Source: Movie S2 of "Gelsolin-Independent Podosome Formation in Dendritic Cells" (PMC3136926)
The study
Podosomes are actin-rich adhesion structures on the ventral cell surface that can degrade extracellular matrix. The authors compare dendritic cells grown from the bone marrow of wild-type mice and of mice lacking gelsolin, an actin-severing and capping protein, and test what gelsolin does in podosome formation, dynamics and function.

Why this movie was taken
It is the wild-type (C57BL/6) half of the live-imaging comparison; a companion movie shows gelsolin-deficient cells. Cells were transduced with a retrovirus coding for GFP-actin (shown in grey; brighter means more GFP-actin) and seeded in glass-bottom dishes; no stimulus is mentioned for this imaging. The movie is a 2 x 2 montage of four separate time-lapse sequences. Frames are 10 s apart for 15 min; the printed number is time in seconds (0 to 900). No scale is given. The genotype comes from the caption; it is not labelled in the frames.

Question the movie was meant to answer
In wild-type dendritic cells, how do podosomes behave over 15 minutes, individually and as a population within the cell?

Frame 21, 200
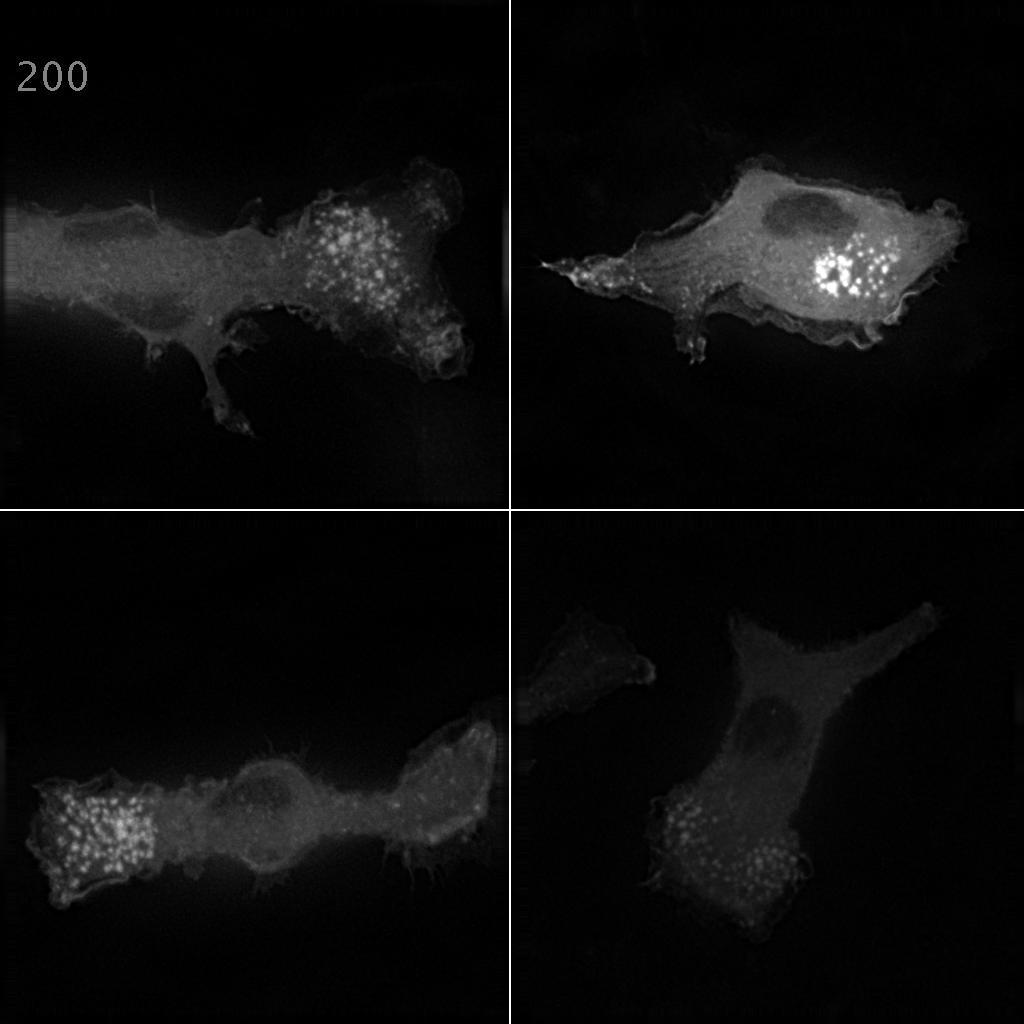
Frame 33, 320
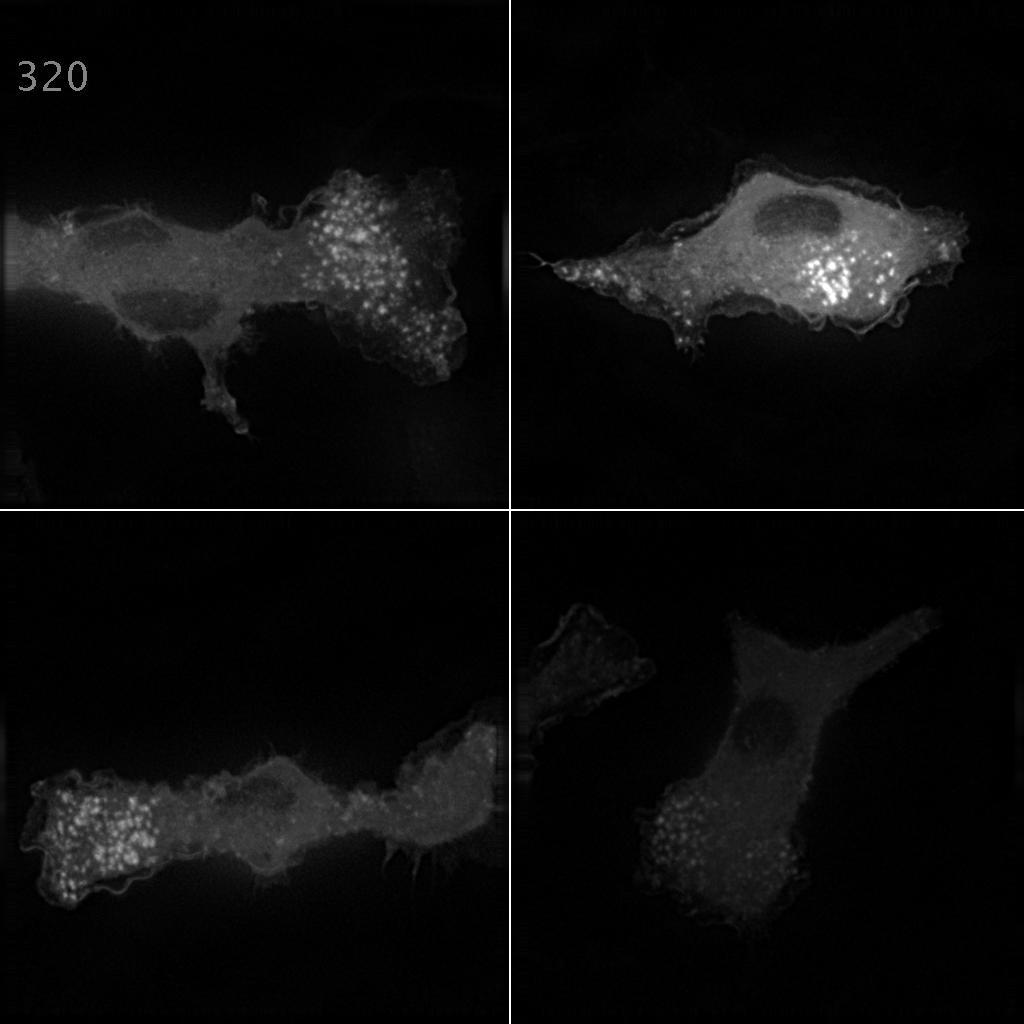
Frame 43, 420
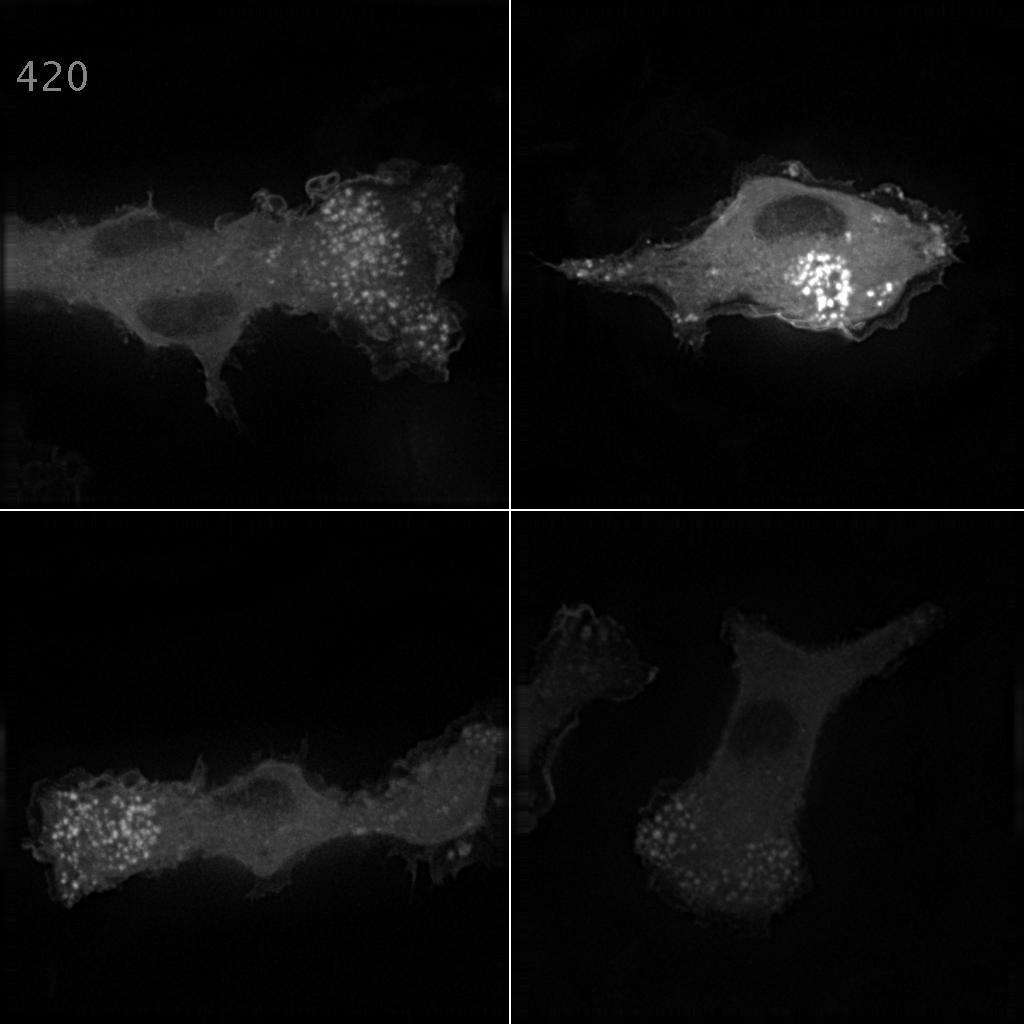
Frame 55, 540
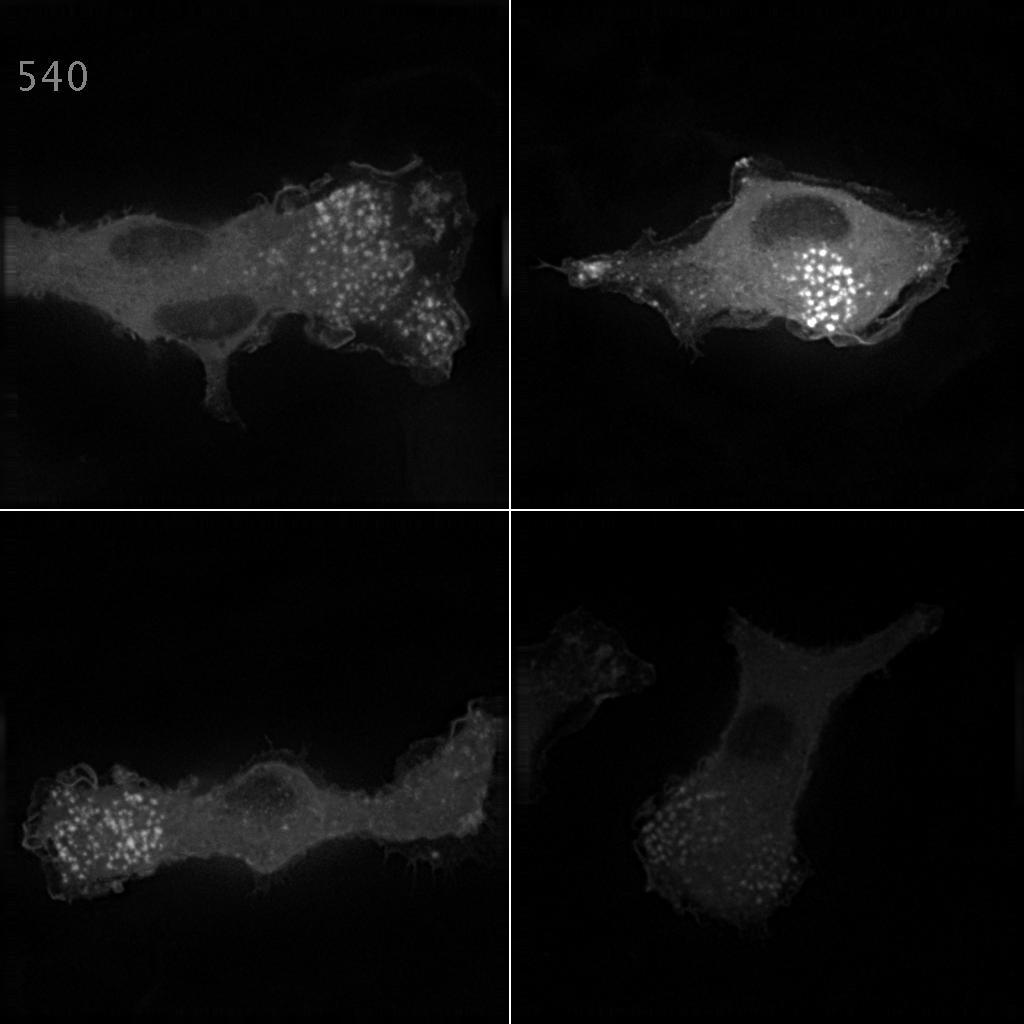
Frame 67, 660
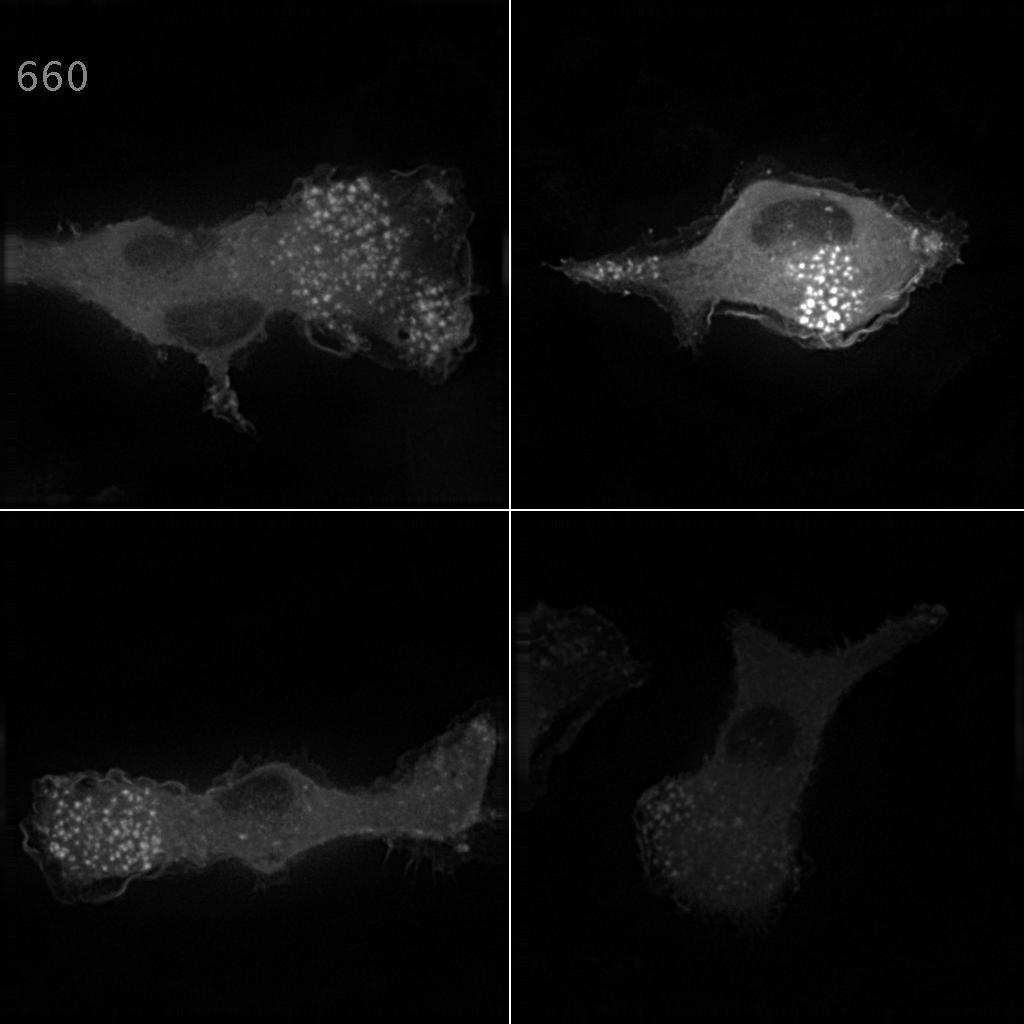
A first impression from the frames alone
Crowding of the cores may recur about every four minutes, with the two rings as its strongest phases. Seen: the cluster is crowded or ring-like around 160-200 s and 400-440 s, and crowded with large, partly merged cores around 620-660 s and again around 820-870 s. Between these it resolves into smaller separate cores (about 320 s, 540 s, 690-780 s, 900 s). The episodes are about 200-240 s apart, which the notes treat only as two ring openings. Known: podosome cores oscillate in actin content and neighbouring cores are coupled. Inference: the whole cluster may run a collective cycle in which actin supply or network tension alternately concentrates and disperses cores. The reading is by eye from sampled frames, and four episodes in one cell is weak evidence for a period.

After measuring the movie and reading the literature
No proven four-minute cycle in podosome cluster
In one mouse dendritic cell the actin spots brighten and swell at about the times the reader picked, but they do not crowd together then, and over 15 minutes the swelling is no more regular than random slow fluctuation.

Podosome cores are short-lived actin columns that assemble, brighten, merge or split, and vanish within minutes. The first reader saw the main cluster of one wild-type dendritic cell crowd at about 180, 420, 640 and 845 s and proposed a collective four-minute cycle. The decisive tests, a longer unsaturated recording and myosin inhibition, cannot be run here.

Part of the observation holds. Bright core area, core width and peak brightness are raised in the named windows over the named gaps, and for bright area no other phase does as well, at 5 of 5 thresholds from 180 to 240. It is not crowding: spacing and neighbour number do not differ, and fewer cores are counted. Clipped cores look larger and merged when brighter, which probably read as crowding (inference; clipping). The levels do not recur: bright blobs in the last two windows are smaller than in the 310-330 s gap.

The cycle is not supported. None of ten metrics has a significant 190-260 s period. The best-controlled one, bright area, detects an added 10% intensity cycle or core-swelling cycle at 4 of 4 phases. Core number comes close (p=0.054), but its control is uninformative, and spacing would reveal only large (15%) breathing reliably. Bright area also peaks at 60, 270 and 480 s, and 27% of noise series contain four peaks so spaced. Three of four parts of the cluster rise in the named windows, so a shared rise is possible, but none of the four is periodic. Seven other cells give 1 nominal hit in 70 tests.

Turnover is a sufficient explanation, though inferred. Only 3 of 30 cores tracked at 180 s remain at 420 s, and the bright cores move across the cell, so the two ring-like openings are probably built from mostly different cores. The paper's life-cycle plot, about 175 s on average, sets the same time scale. Focus may add a little: nuclear edges are softer in the windows, but hardly follow core size in time.

The paper measures only single-podosome lifetime and reports no cluster cycle; its Fig. 2A appears to show this cell, at 160 s steps. The nearest known behaviour is that human dendritic-cell podosomes oscillate over several minutes, with neighbours coupled in local waves (PMC10202956). A whole-cluster clock would be new, but this one cell gives no adequate evidence for it and cannot exclude a weak one.

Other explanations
1. True collective cycle near 230 s (about 7%). For: by-eye intervals of 205-240 s, the non-significant spectral peaks, and core-pair correlation slightly positive at nearly all distances (r about 0.03-0.07), which a common rise and fall or a lamp/focus change would give. Against: 0 of 10 metrics periodic, with bright area well controlled; top/bottom and left/right bright area correlate 0.30 and 0.29, inside the null ranges; 0 of 4 parts periodic (p=0.41-0.89). For the windows themselves, 3 of 4 parts (top, left, right) rise with them (0.011 each), the bottom does not (0.385): this favours a broadly shared rise but not a period.
2. Focus change contributing to core width (about 8% as the main cause). For: nuclear edge sharpness is lower in the windows (-0.82 SD), and nuclear fine texture correlates -0.39 with core width; cytoplasm texture correlates -0.33 with mean peak. Against: nuclear edge is almost uncorrelated with core width (-0.18), area (0.00) and peak (-0.01); cytoplasm texture does not differ in the windows (-0.21 SD); no focus signal is periodic (p=0.11-0.32), although cytoplasm and nuclear texture spectra also peak at 240 and 210 s, as non-significantly as the cores do. A partial share is not excluded.
3. Saturation (about 2% as the sole cause). 87-430 pixels are at 250 or above in the panel frames sampled. Clipping cannot create a time course, but can turn brighter cores into apparently merged ones (inference).
4. Repeated or spliced frames: excluded; frame differences are 2.05-2.64 throughout.

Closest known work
Nearest: PMC10202956 (opened by passages). Human DC podosomes oscillate with a period of several minutes; neighbours are correlated, distant ones generally not; wave patterns about 3 um across last about 5 min. Same: time scale, actin in cores, collective idea. Differs: local travelling waves, not whole-cluster crowding. Left as new: only a whole-cluster clock, which is not shown here.
PMC5062568 (opened by passages). Human DCs; neighbouring podosomes share fluctuations, distant pairs do not; correlated flow over several micrometres and up to 15 min. No global four-minute cycle in the passages read.
PMC3609734 (opened by passages). Mouse DC GFP-actin; FRAP recovery in 30-90 s; no cluster cycle in the passages read.
PMC5765046 (abstract only): rosettes by de novo assembly or fission in Src-transformed fibroblasts.
PMC5802837 (abstract only): LSP1 regulates podosome oscillation in macrophages.

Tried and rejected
First segmentation linked cores to the ruffling edge; replaced by brightness-gated detection. Ten metrics, two detrendings, AR(1) and circular-shift nulls, threshold sweep, cluster halves, core tracks, pair correlation by distance, and single-phase controls. Those single-phase controls were too generous: at 4 phases core number detected only 2 of 4 whatever was added, neighbour number 0 of 4 and spacing 2 of 4 at 7% breathing, so those negatives bear only on large changes. Largest-blob share and void size failed their controls and do not count. Pair correlation did not fall with distance, so it gives no evidence of local waves here.

